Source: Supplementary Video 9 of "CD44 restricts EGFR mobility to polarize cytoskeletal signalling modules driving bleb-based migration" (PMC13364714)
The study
The authors squeeze A375M2 human metastatic melanoma cells to a height of 3 µm on a low-adhesive surface (PLL-g-PEG). Many cells then form one long, lasting bleb, called a leader bleb, joined to the cell body at a neck. The authors ask how membrane receptors and signalling are arranged along this bleb.

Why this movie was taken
It is a photobleaching experiment on live, confined cells. Left panel: EGFR-GFP, a tagged transmembrane growth factor receptor. Right panel: CAAX-eGFP, a marker of bulk membrane (inner leaflet). Colours show fluorescence intensity, dark purple low and pale yellow high, with a separate scale for each panel. A rectangle across the bleb's width, close to the neck, is bleached at 0 s. The white boxes probably mark the region of interest; the paper does not say for the movie. The printed clock runs from -5 s to 49 s, about 1 s per frame. Scale bar 5 µm.

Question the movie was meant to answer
After bleaching, how does fluorescence return, does the bleached area shift along the bleb, and do the two markers behave alike?

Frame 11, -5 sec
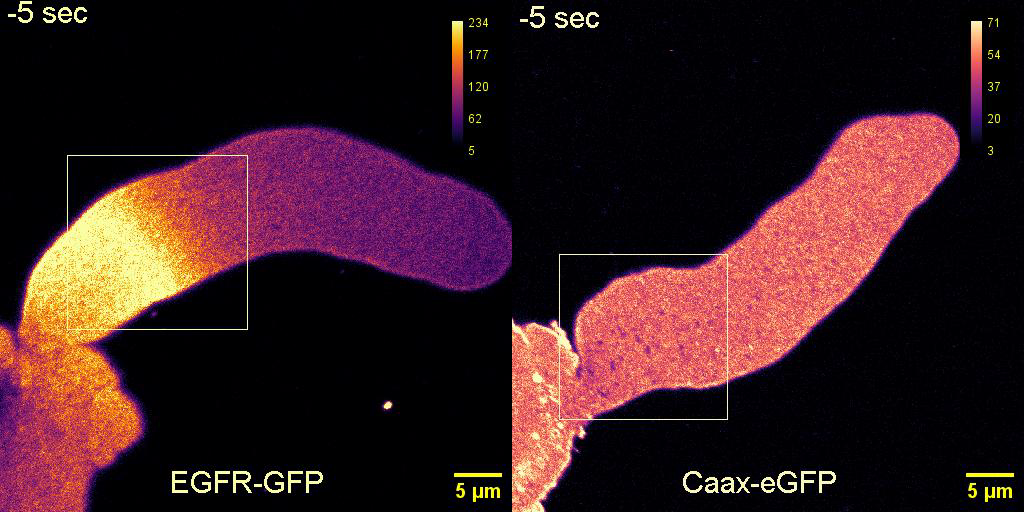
Two confined melanoma cells have each pushed out a leader bleb, a long, smooth lobe joined to the cell body at a neck. In such blebs, cytoplasmic pressure pushes out the membrane while, as known from other work, a thin actin cortex flows from the tip back toward the neck, where myosin is concentrated (PMC4522647) and the filaments are taken apart (PMC8253594).

Before bleaching, EGFR is already strongly polarized. It rises from the neck through the base of the bleb to a peak about 10 µm along, where many receptors' signals reach the top of the display scale and hide the true peak. It then falls by half over the next 10 µm or so and declines gently to the tip. The lipid-anchored CAAX probe is nearly even from neck to tip in its bleb, apart from small dim spots near the neck that may be sites where membrane is excluded or displaced. Extra or folded membrane is therefore an unlikely cause of the EGFR gradient, though the two markers are in different cells.

Over the life of the bleb, diffusion would erode such a gradient, so something probably maintains it: cortical or membrane flow carrying receptors rearward, or trapping near the neck. Bleaching will help separate these: diffusion should blur and fill the bleached band, flow should shift it along the bleb, and immobile receptors should leave it in place.

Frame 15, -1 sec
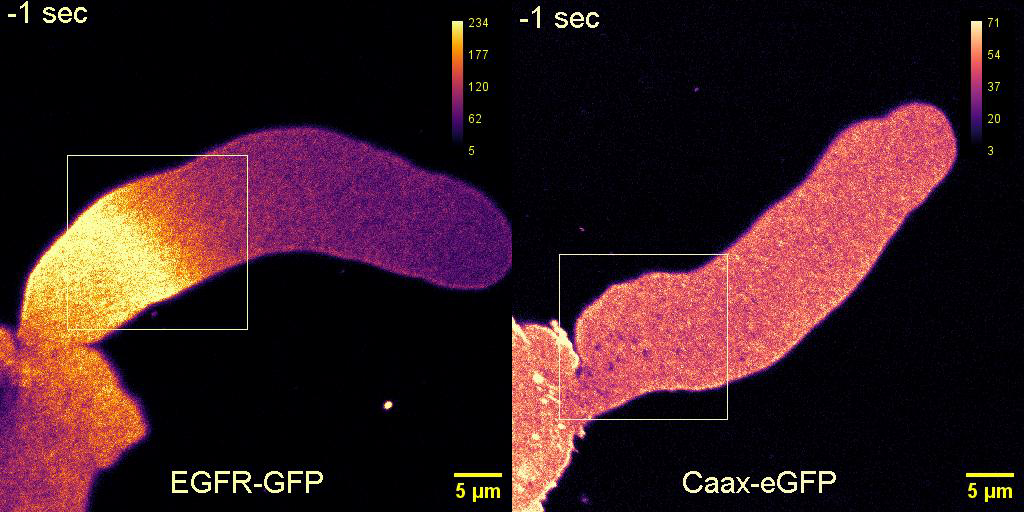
The CAAX-labelled bleb is still being pushed outward at its tip while its base draws in. One side of the tip rises by nearly 1 µm in 4 s, leaving a shallow notch between the new bulge and the older shoulder, which barely moves. Over the same seconds one flank near the neck retreats by about half a micrometre, and the base loses about as much projected area as the tip gains. Cytoplasm is therefore probably being squeezed tipward, expanding the membrane where the cortex is weakest or least attached, though no cortex marker is shown. CAAX in the bulge is about as bright as in the rest of the bleb, so membrane carrying the probe supplies the new surface without visible dilution.

In the other cell, the EGFR gradient keeps its position and steepness, and the outline hardly changes. Receptor accumulation near the neck is therefore steady over these seconds, a useful baseline. A steady profile does not mean still receptors: rearward transport balanced by diffusion would look the same as trapping. Bleaching has not yet begun.

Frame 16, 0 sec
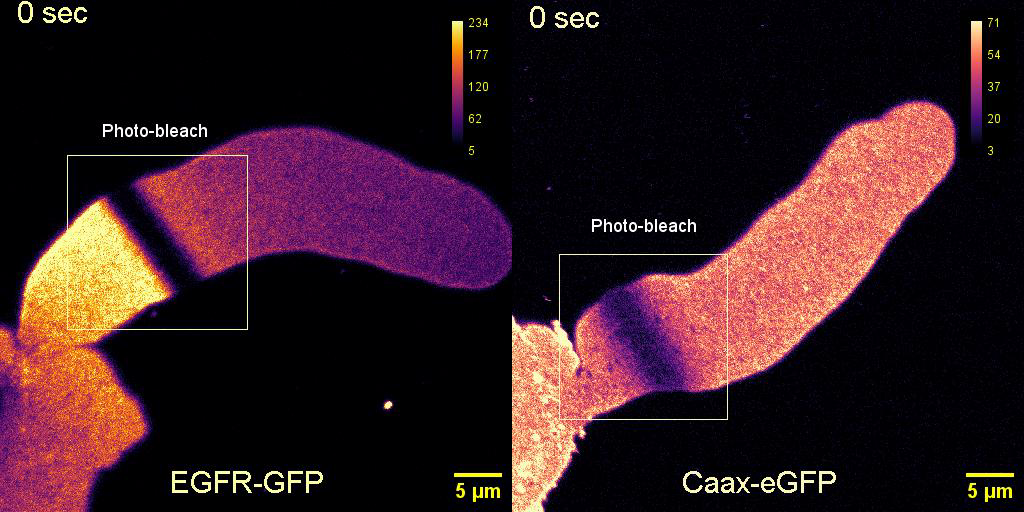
The laser has switched off GFP in a band across each bleb. The receptors and CAAX probes there are still present but dark, and neither bleb has visibly changed shape. Already the two markers differ: the EGFR band is almost black and about 4 µm wide at half depth with fairly sharp edges, whereas the CAAX band keeps about a quarter of its signal, is between 5 and 6 µm wide and grades softly into its surroundings.

Probably the lipid-anchored CAAX diffuses fast enough to exchange with neighbouring membrane during the bleach itself, while EGFR, a transmembrane protein with extracellular and cytoplasmic domains, moves more slowly. Weaker bleaching or a soluble CAAX pool could contribute, so one frame cannot settle this. The rest of the CAAX cell, body and bleb alike, steps up by about a tenth in this frame, which suggests rescaling of the display, so CAAX is best compared within a frame.

The EGFR band cuts across the steep part of the gradient, with dense receptor on its neck side and far less on its tip side. Diffusion alone should therefore fill it mainly from the neck, making its dark centre appear to move tipward. Movement toward the neck would argue for rearward transport.

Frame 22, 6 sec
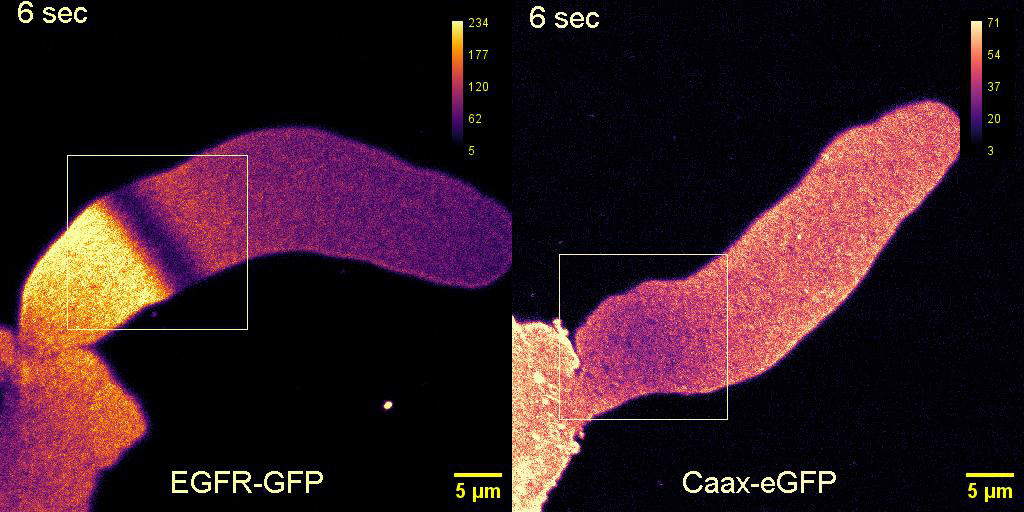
CAAX refills its bleached band quickly by lateral diffusion along the inner leaflet. Within 2–3 s the band loses its edges, and by 6 s it is a dim zone about 12 µm wide and a third below the rest of the bleb. As its centre brightens, the flanks darken on both sides, so bleached probes are spreading out as fluorescent ones enter. The rate of widening implies a diffusion coefficient near 1.5 µm² per second, which supports the earlier idea that CAAX exchanged during the bleach itself. The base of the bleb toward the neck now stays dimmer than the cell body, perhaps because the narrow neck slows resupply.

EGFR is much slower but not frozen. Its band remains distinct, while its centre climbs from under a tenth to about a quarter of the earlier level and its edges soften. The half facing the neck brightens more than the half facing the tip, and the membrane on both flanks dims. Receptors therefore cross from the dense side into the band while bleached ones leave, which argues against complete immobilization near the neck. The dark centre has hardly moved, at most a fraction of a micrometre tipward and not toward the neck, as expected so early for diffusion across a gradient.

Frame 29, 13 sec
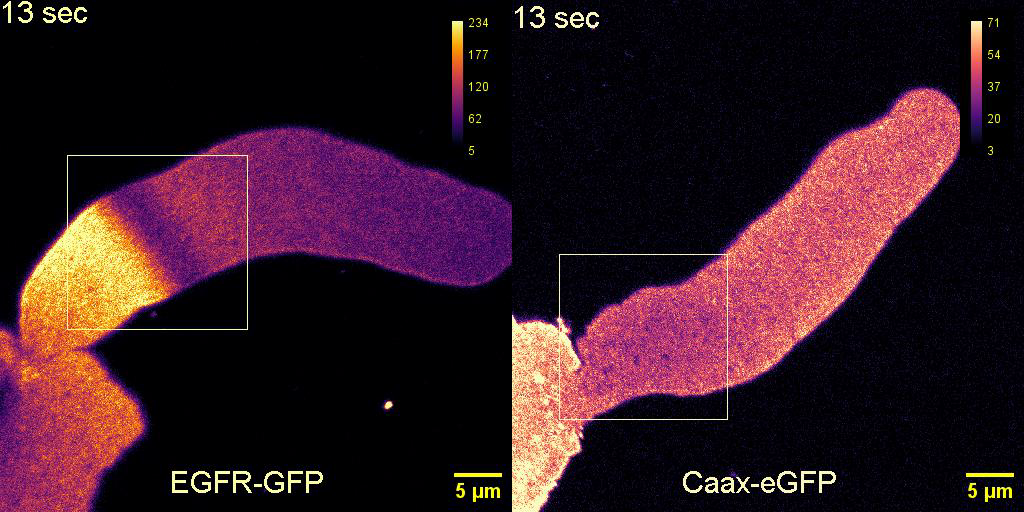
In the CAAX cell, lipid-anchored probes have now mixed across most of the bleb base. The bleached zone has flattened into a broad dip, about a fifth below the far bleb, while the rest of the bleb dims relative to the cell body, as expected if bleached molecules are being shared along it and exchange through the neck is slow. Imaging loss could add to this. The base keeps drawing in on one flank and is now about 2 µm narrower than at the start, as the rounded tip bulge advances about 1 µm and its notch deepens. Contraction at the base probably helps push contents tipward.

EGFR continues to mix slowly. The centre of its band is back to nearly 40% of its earlier level and the band is still clear at 13 s, long after CAAX lost its edges. Refilling comes mainly from the receptor-rich neck side: that half of the band is clearly brighter than the half toward the tip, and the darkest line has edged about half a micrometre tipward. The neck-side border is only about half as steep as just after the bleach, although its midpoint stays put, which is how a diffusing step behaves. Nothing here requires a force or barrier opposing the receptors, and no shift toward the neck supports rearward transport.

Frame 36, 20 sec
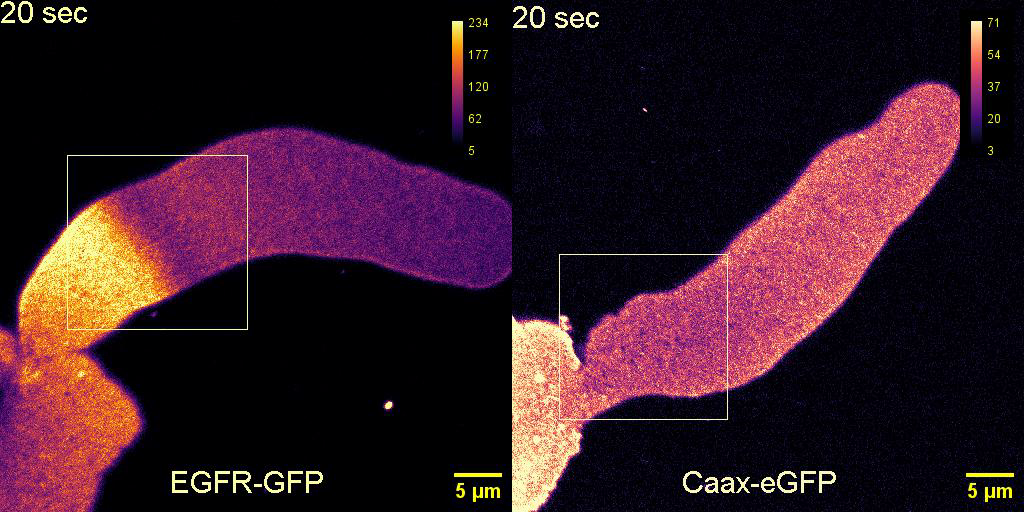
EGFR has now refilled about half of its earlier level at the centre of the bleached band, mostly from the receptor-rich neck side. The neck half of the band has risen well above the tip half, and the darkest strip now lies about 1 µm tipward of where it began. The tipward edge has almost dissolved as receptors there mix in both directions and the membrane beyond it dims. This is the pattern predicted for diffusion down a gradient: the dense side spills tipward and pushes the minimum that way. The border with the dense side has kept its midpoint but lost more than half its steepness, while receptor-rich membrane beside it has dimmed as bleached receptors mix in. Receptors at the border are therefore mobile in both directions, and neither rearward drift nor a barrier is needed to explain the fill.

CAAX has only a broad dip left, about 15% below the far bleb, now reaching from the base toward the middle of the bleb, consistent with continued diffusive mixing, while the cell body remains brighter. The base has narrowed by roughly another half micrometre, and the tip bulge advances by about the same and widens, partly filling the notch.

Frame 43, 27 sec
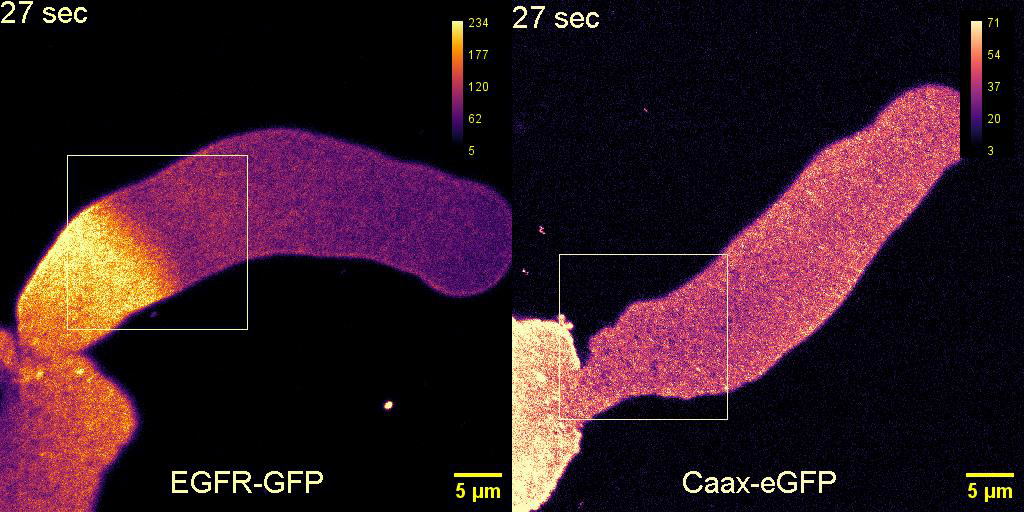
EGFR is returning to a one-way gradient: the last dark strip of the bleached band, displaced 1–2 µm tipward, has almost merged with the receptor-poor membrane toward the tip. The centre of the original band has regained a little over half of its earlier level, and density now slopes down from the neck side about a third as steeply as just after the bleach. The foot of this slope has spread more than 2 µm tipward while its midpoint has moved by only about half a micrometre. Receptors are therefore spilling out of the dense zone much as free mixing would allow. Neckward movement of the band remains unseen.

The EGFR cell's bleb is also growing now. One side of its tip bulges out by roughly 1 µm, leaving a notch behind it, and this new surface is about as receptor-poor as the rest of the tip. Expansion there probably adds membrane without bringing much EGFR, which would help keep the tip depleted.

CAAX keeps levelling: a faint dip of about a tenth now stretches from the base into the middle of the bleb, while the cell body stays brighter. Its base continues to narrow, but its tip pauses.

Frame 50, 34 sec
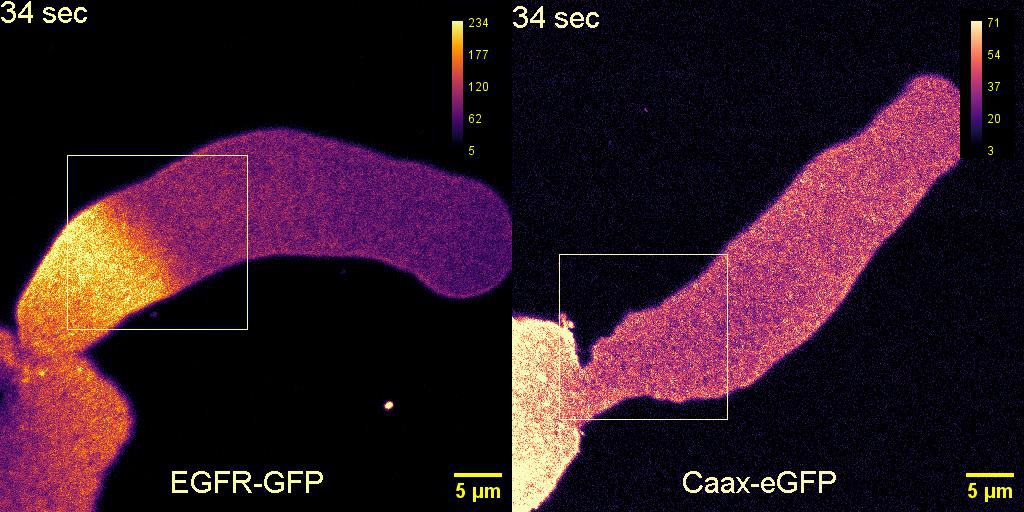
EGFR shows a one-way gradient again, but its recovery is only partial. The dark strip is no longer distinguishable, yet the membrane that was bleached has regained about 60% of its earlier receptor signal. Density slopes down gently into the poor tip-side membrane, with its midpoint still within about 1 µm of the bleach edge. The dense membrane next to the band has dimmed by more than a tenth, roughly twice as much as places far from the bleach, so imaging loss alone is not enough and bleached receptors are mixing into it. Receptors there are not firmly trapped, but rearward drift balanced by diffusion and weak, reversible retention could both still maintain the gradient. As this bleb's tip has grown, the side lobe of its cell body has drawn in by about 1 µm, so the body may be feeding cytoplasm into the bleb.

CAAX retains a shallow dip of about a tenth, now lying near mid-bleb rather than at the base, with the cell body still brighter, so slow exchange through the neck persists. That bleb's tip advances by about 1 µm as the flank beside the neck draws in further, widening the cleft with the cell body. Probably cortical contraction at the base helps keep pressure on the growing tip, but no actomyosin marker shows this.

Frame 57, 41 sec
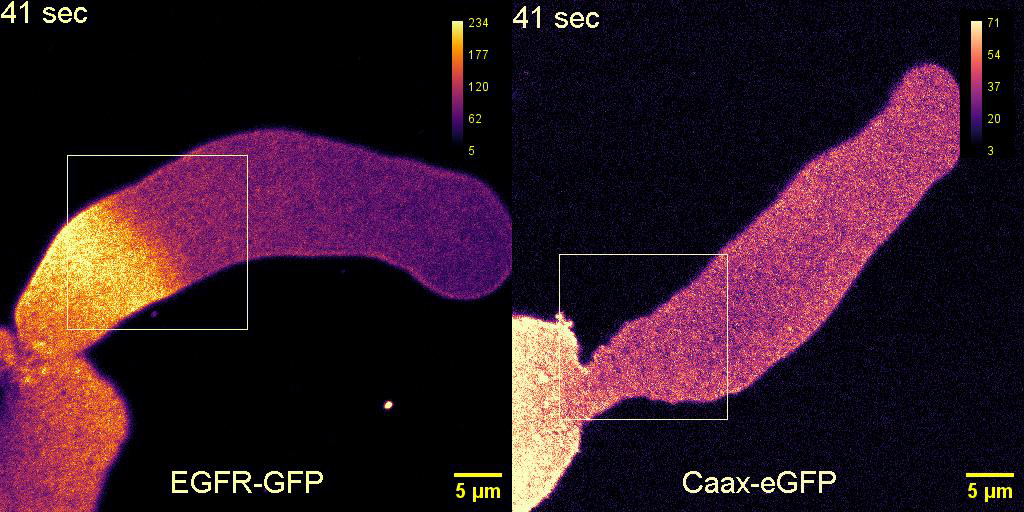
EGFR now holds a one-way gradient whose border is relaxing tipward. The dense zone reaches farther along the bleb, its midpoint having moved about 1 µm since the bleach, while the formerly bleached membrane has regained a little more than 60% of its earlier signal. Receptors are spilling slowly down the gradient, and bleached ones are spreading into the dense zone in return. The steep step on the neck side was made by the laser and has been softening ever since, so it was never evidence of a barrier. The tip stays poor, but at this mobility receptors have had time to spread only a few micrometres, so that alone does not separate rearward drift from weak retention; no neckward shift has appeared.

CAAX is almost level but not quite: the base has recovered nearly to the level of the far bleb, leaving a dip of about a tenth near mid-bleb. Fluorescent probe entering through the neck probably refills the base first, while contraction there pushes the dim membrane tipward. Its tip advances another 1 µm, rounding into a knob as the older shoulder stays behind, and the base is now only a little over half its original width. Basal contraction is a likely pressure source, though no actomyosin marker shows it.

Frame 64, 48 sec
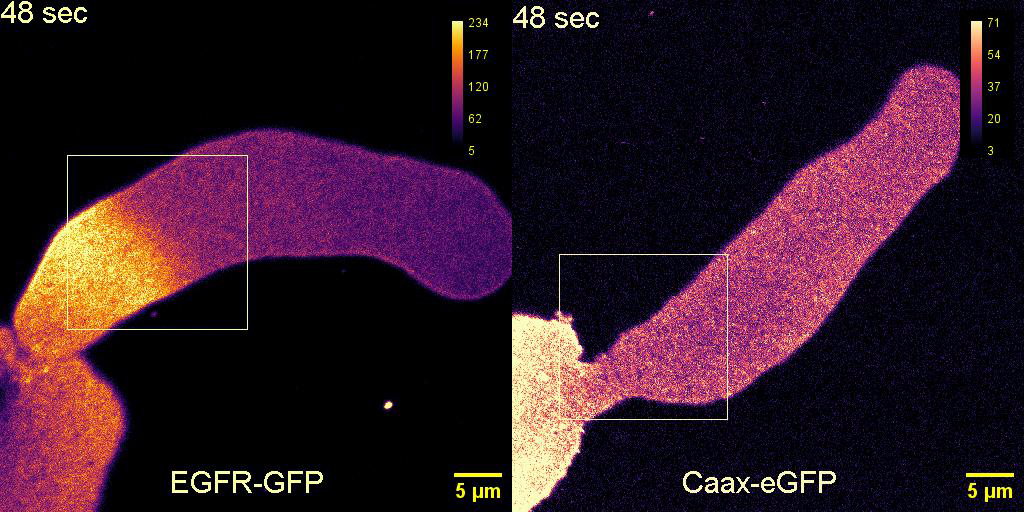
EGFR keeps its polarity, although its receptors have had almost 50 s to mix. Density is still highest in the neck-side membrane and low toward the tip, but the border has become several times shallower than just after the bleach and its midpoint has moved more than 1 µm tipward. The bleached membrane has regained about two thirds of its earlier signal, the half nearer the neck ahead of the half nearer the tip, so mobile receptors have entered mainly from the dense side and permanent immobilization cannot explain the gradient. No neckward shift of the band was seen. Rearward drift balanced by diffusion and weak, reversible retention both remain possible, and this sequence shows neither directly.

CAAX is nearly level apart from a faint dip near mid-bleb. Its band lost its edges in 2–3 s, whereas the EGFR strip took about half a minute to disappear, which fits roughly tenfold freer lateral movement in the inner leaflet. Its cell body stays brighter than the bleb.

The CAAX bleb's base draws in a little further, to about half its starting width, and its flanks smooth. Its tip broadens a little without visibly advancing. One side of the tip is cut off by the edge of the image, so further extension could be hidden.

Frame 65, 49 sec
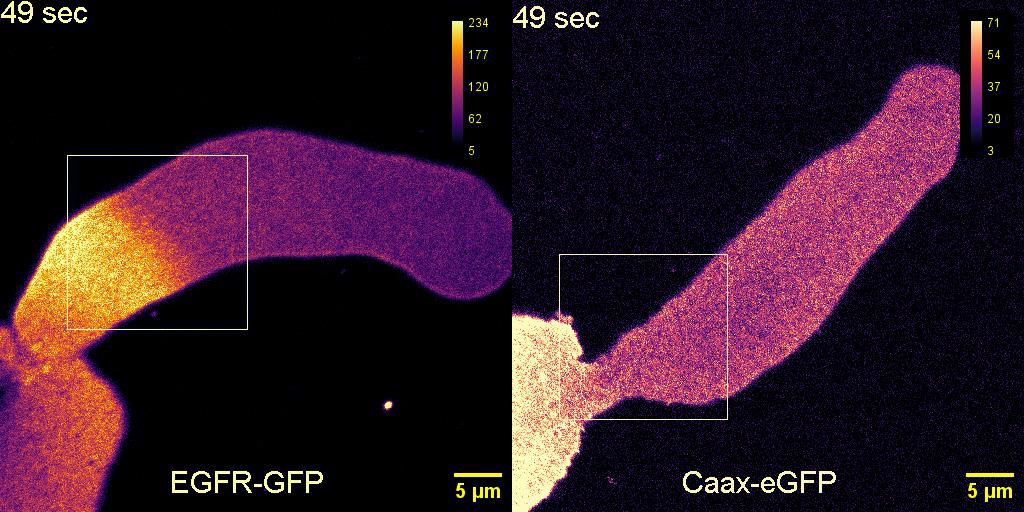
Neither marker visibly redistributes over this last second. EGFR stays dense on the neck side and sparse toward the tip, with its border in place. CAAX stays nearly level along its bleb and brighter in the cell body, and its fine speckle differences are no larger than frame-to-frame noise. Both blebs keep their outlines.

EGFR polarity thus persists while receptors exchange, but the time is short. Diffusion near 0.15 µm² per second reproduces the refilling from the band's inner neck-side edge tipward, including the tipward slide of the dark strip, with no rearward drift. At that rate receptors spread only about 4 µm in 49 s, so the unbleached part of a gradient this long would survive almost unchanged even if nothing maintained it. Balancing the gradient would need a rearward drift of only one or two hundredths of a micrometre per second, shifting the band by less than 1 µm, so the absence of a neckward shift is weak evidence against transport. Reversible retention near the neck also remains possible.

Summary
Two melanoma cells keep a leader bleb while their membrane markers mix. From −5 s, EGFR is concentrated in the base of its bleb and sparse toward the tip, whereas CAAX is nearly even. At 0 s, bleaching darkens a band near each neck. CAAX, held by a lipid anchor, spreads freely at about 1.5 µm² per second: its band loses its edges within 2–3 s, is a zone about 12 µm wide at 6 s and is only about 15% deep by 20 s. EGFR moves about ten times more slowly, near 0.15 µm² per second: its band is still clear at 13 s, is about half refilled at 20 s, merges with the receptor-poor side by 27–34 s and has regained about two thirds of its earlier signal at 49 s. EGFR polarity persists, but at this mobility a gradient so long would barely change in 50 s even if nothing maintained it. Meanwhile the CAAX bleb extends as its base narrows.

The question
Fluorescence returns to both bands, and the markers clearly differ in speed. EGFR returns directionally, mainly from the dense neck side: the neck half of its band leads the tip half from 6 s on, and the darkest strip slides 1–2 µm tipward by 27 s. This is what diffusion down a gradient predicts, so it needs neither a barrier nor a drift at the border, and no neckward shift appears. CAAX first spreads nearly evenly; its remaining dip, about a tenth deep, lies more than 10 µm farther tipward at 41–49 s than at 6 s. Narrowing of the base could displace contents by only about 4 µm, so probe entering through the neck probably refills the base too.

The movie alone cannot tell slow rearward transport from retention. Other movies from the study favour retention. EGFR stays higher toward the base than at the tip in a cell given jasplakinolide, used there to test actin flow, and bleached EGFR recovers about half as fast at the base as at the tip. EGFR is nearly even along the bleb in a cell depleted of CD44. These are single cells.

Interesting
EGFR peaks about 10 µm tipward of the neck, and the neck itself is dimmer (−5 and 49 s). Receptors may be held best there, or be removed or released at the neck. The offset is fairly certain, its cause is not. Test: image EGFR with CD44, actin and an endocytosis marker, and block each.

The CAAX bleb's base narrows steadily to roughly half its width while the tip advances (−5 to 48 s). The base loses more projected area than the visible tip gains, and part of the tip is out of view. Contraction may squeeze cytoplasm and membrane tipward. The shape change is clear, the mechanism a guess. Test: image myosin II, inhibit it, and track membrane-bound particles.

CAAX becomes much brighter in the cell body relative to the bleb (−5 to 49 s). The apparent brightening of the body is probably display rescaling, because its signal jumps at the bleach together with the unbleached bleb, and the background rises too. The growing contrast is more likely real: imaging may deplete the bleb, which is resupplied slowly through its neck, while the body draws on unimaged membrane. I am unsure of this cause. Test: image an unbleached cell at the same rate with raw intensities.

